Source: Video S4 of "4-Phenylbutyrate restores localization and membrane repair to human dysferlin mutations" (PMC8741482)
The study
The authors express normal or patient-mutant human dysferlin, a muscle membrane protein, in cultured cells, test small molecules on the mutants, and use laser wounding to assay plasma membrane repair in myotubes and mouse muscle fibres.

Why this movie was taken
It is the vehicle-treated wild-type reference in the myotube drug test. GREG cells (a dysferlin-deficient mouse myoblast line) were transfected with wild-type human dysferlin, sorted for DsRed, differentiated for 48 h and given DMSO. Green is FM1-43, a normally membrane-impermeant dye in the calcium-containing bath. A 405 nm laser irradiates a region of plasma membrane for 5-10 s; the white arrow probably marks this site. Single confocal view, room temperature. Imaging starts before wounding; frames are stated to be 1.1 s apart for about 3 min. No clock or scale bar is visible.

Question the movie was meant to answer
How does FM1-43 fluorescence inside the myotube near the wound site behave over time after laser injury?

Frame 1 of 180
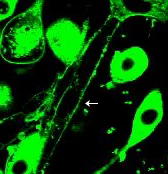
The target is a myotube, a long muscle cell formed by myoblast fusion. Its plasma membrane keeps millimolar calcium out of the cytosol. When that membrane tears, calcium rushes in, and work in other muscle cells indicates that dysferlin, a membrane-anchored protein with calcium- and lipid-binding C2 domains, helps bring vesicles and membrane to the wound to reseal it. These cells lack their own dysferlin and should carry the normal human protein, although no signal here reports it.

FM1-43 fluoresces strongly once it inserts into lipid. Intact cells should show it mainly in the surface membrane, whereas a breach lets it reach the internal membranes. Its accumulation near the wound will therefore report how long the membrane stays open.

At the arrow, the myotube appears uninjured: its membrane is a thin, beaded labelled line and the adjoining cytoplasm is dark, so the barrier is holding. The beads may be surface folds or endocytosed vesicles. Several rounded or tapered neighbours are already filled with dye around dark, probably nuclear, spaces. They were probably leaky or dying before the wound, though heavy endocytosis could contribute; their near-saturated signal makes them poor reporters of new entry. The large cell at upper left is intermediate, with a labelled rim and strong internal staining.

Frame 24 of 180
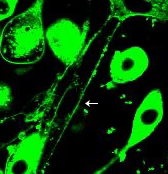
The laser strikes the myotube in this interval, yet its barrier still keeps FM1-43 out. At about 11 s, between two successive frames, the labelled membrane loses roughly three-quarters of its signal along one short stretch, while the membrane on either side is unchanged. So sudden and confined a loss is almost certainly dye bleached by the 405 nm beam. The stretch lies a little beyond the arrow, toward the branched cell at the myotube's end, so the arrow marks the site only approximately.

The stretch regains half of its lost signal in about 4 s and is back at its starting level by now, some 15 s later. Its middle recovers at least as fast as its ends, so fresh dye probably enters the membrane from the bath as well as by sliding along it. This refilling shows a dye-accessible membrane, not in itself a healed wound.

The cytoplasm behind the stretch, and beside the arrow, stays as dark as before the pulse. A sizeable tear should already show as a spreading stain. Either the beam bleached dye without tearing the membrane, or a small breach closed before detectable dye entered. Small puncta between the myotube's edges shift without spreading, perhaps as endocytic vesicles.

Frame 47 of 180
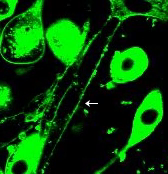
The myotube still excludes FM1-43 about 40 s after the laser pulse. The cytoplasm behind the irradiated stretch stays dark, and the membrane there is continuous and now slightly brighter than before the pulse, by about a fifth. Added membrane could do this, but slow dye loading or a small focus shift would too, and there is no bulge or dense cap. In myoblasts, dysferlin-containing vesicles fuse within seconds of laser injury (PMC7565960), so a repair response could be over already. Without visible dye entry, this quiet cannot be credited to dysferlin.

The puncta between the myotube's edges draw into a tighter, brighter group near the end of the inner membrane line. They lie across the myotube from the irradiated stretch, so vesicles responding to the pulse are possible; folds of the far edge coming into focus are at least as likely.

The myotube's far edge is also parting from the large stained cell beside it, leaving a widening dark cleft. This slow movement began before the pulse, so it is not clearly a response to injury. The saturated neighbours keep their outlines, while staining in the partly stained cell creeps toward its tapered process.

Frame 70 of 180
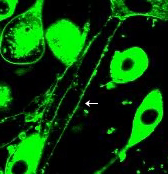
The myotube's barrier still holds at about 76 s, roughly 65 s after the pulse. The cytoplasm behind the irradiated stretch and beside the arrow remains dark, and the bleached membrane has stayed filled with dye. The myotube neither blebs nor visibly contracts. A large calcium influx can provoke such responses in muscle cells, though myotubes this young may contract weakly, so this only modestly supports the absence of a substantial open wound.

The far edge continues to part from the large stained neighbour, and the cleft between them is now plain. A relaxing contact or a small shift of the myotube would explain this; nothing here ties it to the laser. Puncta at the end of the inner membrane line remain grouped and gain a little signal.

The partly stained neighbour is still changing. The dark zone beneath most of its rim stays open, so dye is not flooding in there, but its bright interior has extended toward its tapered process. Continuing uptake, organelles carrying dye in that direction, or a slow change of focus could each cause this.

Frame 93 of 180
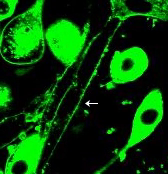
The myotube's surface barrier is still intact at about 101 s, some 90 s after the pulse. FM1-43 has not spread behind the irradiated stretch, whose membrane stays continuous and is now about a quarter brighter than before the pulse. Unirradiated parts of the same edge have brightened too, some by nearly as much, so this is not specific evidence for membrane added at a wound. Any lesion was too small, or closed too fast, for this plane to register dye entry; bleaching without a tear fits equally well.

On the outer face just beyond the arrow, a faint labelled thickening has appeared beside a loose speck. It lies outside the irradiated stretch and may be a small protrusion or attached debris.

Near the inner membrane line, the puncta are brighter and more tightly gathered. The far edge has become a thin line running down toward them, clear of the large stained neighbour, so some of this signal may be membrane entering the focal plane. In the partly stained cell, puncta keep shifting beneath the rim while the bright interior reaches further toward its tapered process.

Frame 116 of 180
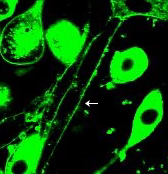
The myotube still excludes FM1-43 at about 127 s, nearly two minutes after the pulse: the cytoplasm behind the irradiated stretch and beside the arrow remains dark, and the membrane runs through both without a gap. A large lesion that stayed open would have filled this region with dye by now. The frames still cannot separate rapid resealing of a small wound from irradiation that never tore the membrane, so they do not yet demonstrate dysferlin-dependent repair. The faint thickening on the outer face just beyond the arrow persists without any stain inside it.

The puncta across from the irradiated stretch have gained a little more signal and stay clustered at the inner membrane line. They form no bridge to the irradiated membrane, which argues against an obvious convoy of vesicles to a wound.

The partly stained cell remains active. Labelled puncta keep changing position beneath its rim, as expected of endosomes or other dye-labelled organelles, and the cytoplasm between them stays fairly dark. Its bright interior keeps the ground it gained toward the tapered process.

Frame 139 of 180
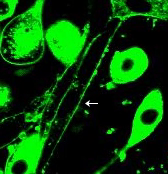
The myotube still excludes FM1-43 at about 152 s. The cytoplasm behind the irradiated stretch and beside the arrow shows no lasting rise, and the labelled membrane stays continuous. FM1-43 that binds internal membranes usually washes out slowly, so a substantial earlier entry should have left a stain even after resealing. Its absence means that little dye ever got into this plane, whether because a tiny lesion closed quickly or because the beam bleached the dye without tearing the membrane. A flat dye signal is what efficient repair would give, but it cannot show on its own that dysferlin closed a wound.

The puncta near the inner membrane line have stopped gaining signal, so their earlier gathering has levelled off.

In the partly stained cell, puncta continue to shift beneath an intact rim, and staining toward the tapered process strengthens a little further. The dark zone under most of the rim stays open, which fits slow uptake or redistribution of organelles better than a sudden breach.

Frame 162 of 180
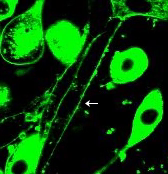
The myotube's barrier remains intact at about 177 s. The cytoplasm behind the irradiated stretch is still free of diffuse FM1-43 staining, and the membrane there is continuous and about a third brighter than before the pulse, without a bulge. A few puncta just inside its arrow-side end have become brighter. They may be vesicles near the surface, but they stay discrete and no stain spreads from them.

Beyond the far edge, where thin cell processes meet beside the myotube, a lacy patch of labelled membrane keeps changing its fine pattern, with small loops and puncta shifting back and forth while the patch stays in place and hardly brightens. This is probably ruffling of thin surface extensions or jostling of vesicles, and it gives no sign of membrane being recruited to the irradiated site. In the partly stained cell, staining toward the tapered process has stopped increasing.

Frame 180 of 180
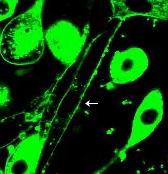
The myotube ends the recording, at about 197 s, with its barrier intact: the cytoplasm behind the irradiated stretch and beside the arrow still excludes FM1-43. From the pulse at about 11 s to the end, no diffuse dye signal develops inside it. The irradiated membrane refilled with dye early and ends about 40% brighter than before the pulse. A stretch of the same edge nearer the branched cell gains as much, so this does not single out a repair cap.

Laser delivery is thus visible but a tear is not. In companion movies of the same assay, two myotubes lose membrane dye at their arrows at the same frame and then take dye into the cytoplasm, one of them filling within a minute. The laser protocol can therefore wound. This cell either resealed a small lesion before detectable dye entered, as expected of a dysferlin-competent cell, or was bleached without being torn.

The partly stained cell still has mobile puncta beneath its rim, and a few come into view where its rim curves toward the large stained neighbour. They are probably vesicles moving through the optical plane. Small puncta inside the myotube also regroup, without diffuse staining around them.

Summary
A myotube's plasma membrane keeps calcium and FM1-43 out of the cytoplasm. In other work on muscle cells, calcium entering through a tear triggers dysferlin-containing vesicles to fuse with the surface (PMC7565960). FM1-43 brightens in lipid, so the dye reaching internal membranes reports how long a wound stays open.

The laser pulse is visible here. At about 11 s (frame 11), a short stretch of the myotube's membrane, a little beyond the arrow toward the branched cell, suddenly lost about three-quarters of its dye signal. It regained half of the loss in about 4 s and all of it within about 15 s. The cytoplasm behind it was dark before the pulse and stayed dark to the end. No tear, and therefore no repair, was seen directly.

Slower changes went on elsewhere. The myotube's far edge parted from a large stained neighbour, beginning before the pulse. Puncta across from the irradiated stretch gathered and brightened until about 127 s. A partly stained neighbour extended its bright interior toward its tapered process while puncta moved beneath its rim. Several neighbours were heavily stained from frame 1, so their dye entered before recording.

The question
After the pulse, FM1-43 fluorescence in the cytoplasm near the wound site stays flat, at or near background, for about 185 s. Only the membrane signal changes: it drops at frame 11, is back to its starting level by about frame 24, then drifts to about 40% above it. Other parts of the same edge also brighten, one by as much, so the late rise is not specific to the site.

The movie answers the question for this plane: no detectable dye entered. It does not show why. Rapid resealing of a small lesion would fit a wild-type dysferlin cell; bleaching without a tear, or entry outside this plane, fits too. Companion myotubes in the same assay take up dye after the pulse, so the laser protocol can wound, but showing that dysferlin made the difference needs many cells of known genotype under equal irradiation.

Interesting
First, the bleached membrane refills with its middle recovering at least as fast as its ends (frames 11 to 24). Dye re-entering from the bath probably contributes, beside sliding along the membrane. I am confident of the bleach and less so of the route; repeating it in dye-free bath, or with a calcium reporter to detect a breach, would separate refilling from repair.

Second, the puncta facing the irradiated stretch brightened after the pulse (frames 24 to 116). They may be vesicles responding to calcium, or folds of the far edge moving into focus as that edge shifts. The change is clear, the cause uncertain; z-stacks and labelled dysferlin would distinguish them.

Third, the partly stained neighbour's bright area grew by nearly a third while a dark zone stayed open under most of its rim. This suggests slow uptake or movement of dye-labelled organelles, though a focus change is possible; dye pulse-chase, an endosome marker and dynamin inhibition would test it.

